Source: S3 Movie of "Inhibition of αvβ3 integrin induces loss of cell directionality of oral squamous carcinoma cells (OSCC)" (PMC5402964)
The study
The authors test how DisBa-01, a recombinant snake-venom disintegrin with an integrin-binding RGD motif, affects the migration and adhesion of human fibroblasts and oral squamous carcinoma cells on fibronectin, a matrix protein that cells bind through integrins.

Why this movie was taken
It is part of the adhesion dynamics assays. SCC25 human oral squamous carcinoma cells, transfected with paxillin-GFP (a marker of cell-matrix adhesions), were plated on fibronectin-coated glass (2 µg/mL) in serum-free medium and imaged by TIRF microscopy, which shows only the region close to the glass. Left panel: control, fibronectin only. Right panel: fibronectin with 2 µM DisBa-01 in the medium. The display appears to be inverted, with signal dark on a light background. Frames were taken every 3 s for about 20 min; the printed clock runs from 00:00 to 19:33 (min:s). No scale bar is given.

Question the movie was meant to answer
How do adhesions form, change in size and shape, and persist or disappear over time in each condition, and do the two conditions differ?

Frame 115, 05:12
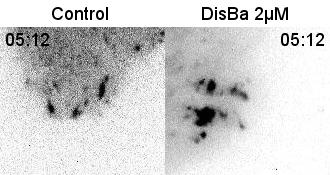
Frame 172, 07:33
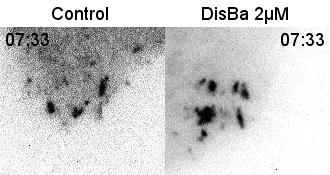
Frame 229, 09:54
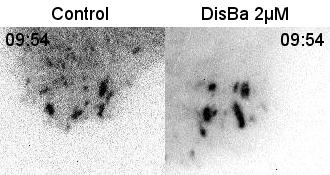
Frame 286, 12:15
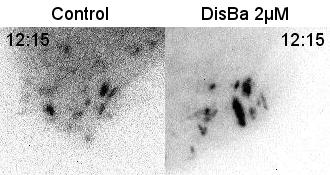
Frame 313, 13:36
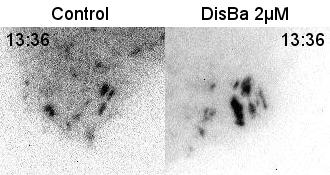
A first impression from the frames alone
The grip in the drug steps sideways to its own adhesions. Seen: the dense streak and its third-generation neighbours have long axes steeply inclined to the direction in which successive generations appear, so each new streak forms largely beside the last, not ahead of it along the same axis. The diffuse paxillin margin also curves past the tips of the streaks on their lower side. Established: mature focal adhesions normally align with the actin bundle pulling on them, often close to the direction of protrusion. Inference: the cell may be moving its grip along its margin, or turning, while traction stays on another axis. The notes call this an outward shift, which may merge a sideways drift with forward protrusion. A mismatch between traction axis and advance would matter for a drug tested on migration, because it could lower directional persistence without stopping adhesion assembly.

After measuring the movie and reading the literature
Some new cell grips form beside old ones
In one drug-treated cancer cell, two of five new grips formed beside an older streak rather than ahead of it as the cell edge bulged sideways, but the untreated cell in the same movie gave the same count, so this looks like ordinary geometry at a curved edge.

The tests that would settle this idea, a membrane or actin label, traction forces and many cells, cannot be run on this movie. The one test that can, the same angles in the control, came out against a drug effect. Two of five new contacts formed beside the nearest older one in the treated cell, and two of five in the control. There is one cell in each panel.

What is seen is narrower than the first reader wrote. Around the dense lower streak the description holds. That streak stays steep, at 102-110 degrees, from frame 190 to 430. Its two neighbours were born 63-66 and 88 degrees off its axis. A kymograph shows three fixed columns lighting up from left to right. All three creep 7-15 pixels along their own axes and under 3 pixels sideways. But the first upper contact was born in line with the step and later became two steep pieces. The outermost contact was born only 29-33 degrees off its neighbour's axis. The fifth birth is ambiguous.

The margin suggests why. Judged by diffuse paxillin, it grew right and down until about frame 205. After that the right side gained 13-18 pixels at the upper rows and 5-12 at the lower rows, while the lower side changed by -12 to +4. The dense streak lies within 0-19 degrees of the nearest margin normal in seven of seven time points. So it is an ordinary radial adhesion pointing at the lower edge, with neighbours added along the margin as the active sector shifted. Against this, the outer and merged upper streaks were 27-50 degrees off their normal in four of four late measurements. The direction of pull and the turning of the cell are inferred.

One measurement favours a treated-cell difference. After frame 205 the control edge advanced about 26 pixels along its streak axis and the treated edge did not. Others point the other way: the treated cell's adhesions were closer to the margin normal (median 29 degrees, 27 measurements) than the control's (50 degrees, 31 measurements). In S5 the noisy tracker found side-by-side births in both panels.

The paper reports lost directionality, circular movement and larger adhesions, but I found no orientation measurement. Its Fig 2A shows a treated cell rimmed by side-by-side adhesions. Adhesions pointing at or lying along the nearest edge are already described. What remains is a small, ordinary record from one cell.

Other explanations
1) Drug-specific mismatch of traction axis and advance: about 5%. FOR: after frame 205 the DisBa edge along the streak axis changed by -3.5 to 0 px while the control edge along its own streak axis (-115 deg) advanced 25.5 to 26.5 px; paper reports loss of directionality. AGAINST: birth angles 2 of 5 side by side in both cells; axis against nearest margin normal is closer in DisBa (median 29 deg, N=27 repeated measurements of one cell) than in control (50 deg, N=31 of one cell); S5 DisBa median 20 deg, N=7. 
2) Streaks follow stress fibres to a fixed off-screen anchor, whatever the edge does: about 15%. FOR: A, C1, C2 share 91-110 deg late on and creep along that axis; C2 is oblique to its margin. AGAINST: no actin label; not testable. 
3) Artefact: under 5%. Repeated frames are known and local; hot pixels rule out crop drift but not stage drift; A moves under 3 px in x while the right edge advances 13-18 px. Glow from bright contacts may inflate the edge shift near them.

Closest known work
Nearest opened: PMC6639384 (Legerstee 2019, passages). It reports focal adhesions lying mostly either perpendicular ('pointing') or parallel to the nearest margin in the cells it bleached. Same: adhesion axis judged against the nearest margin. Different: protein exchange, not where the next adhesion is born. 
PMC4796868 (Missirlis 2016, passages opened): blocking alphavbeta3 on fibronectin lowers directional persistence in fibroblasts without considerable change in adhesion size or stress-fibre orientation. Different: no stepwise births, other cells and inhibitor. 
PMC5402964 (source, opened): same cell; size, maturation, directionality; no orientation. 
PMC6396918 (keratocyte pairs, abstract only): migration direction turns before the traction dipoles. PMC11217342 (KANK1, abstract only): centripetal adhesion sliding. 
Left as new: only the frame-by-frame record of two side-by-side births (C1, C2) in one DisBa-treated SCC25 cell, with axial creep.

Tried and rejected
My first draft called the observation confirmed on the dense streak's neighbours alone; counting all five births narrowed it. Births were chosen by hand in the main group of each panel; three small lower-left DisBa contacts and the left control contacts were left out, so the tracker counts are also given. Tracker linking failed on merges. Kymograph tip positions were contaminated by neighbours. The control edge along -30 deg at cut-off 15 hit the panel limit. The literature searches on pivoting or turning found no direct match.

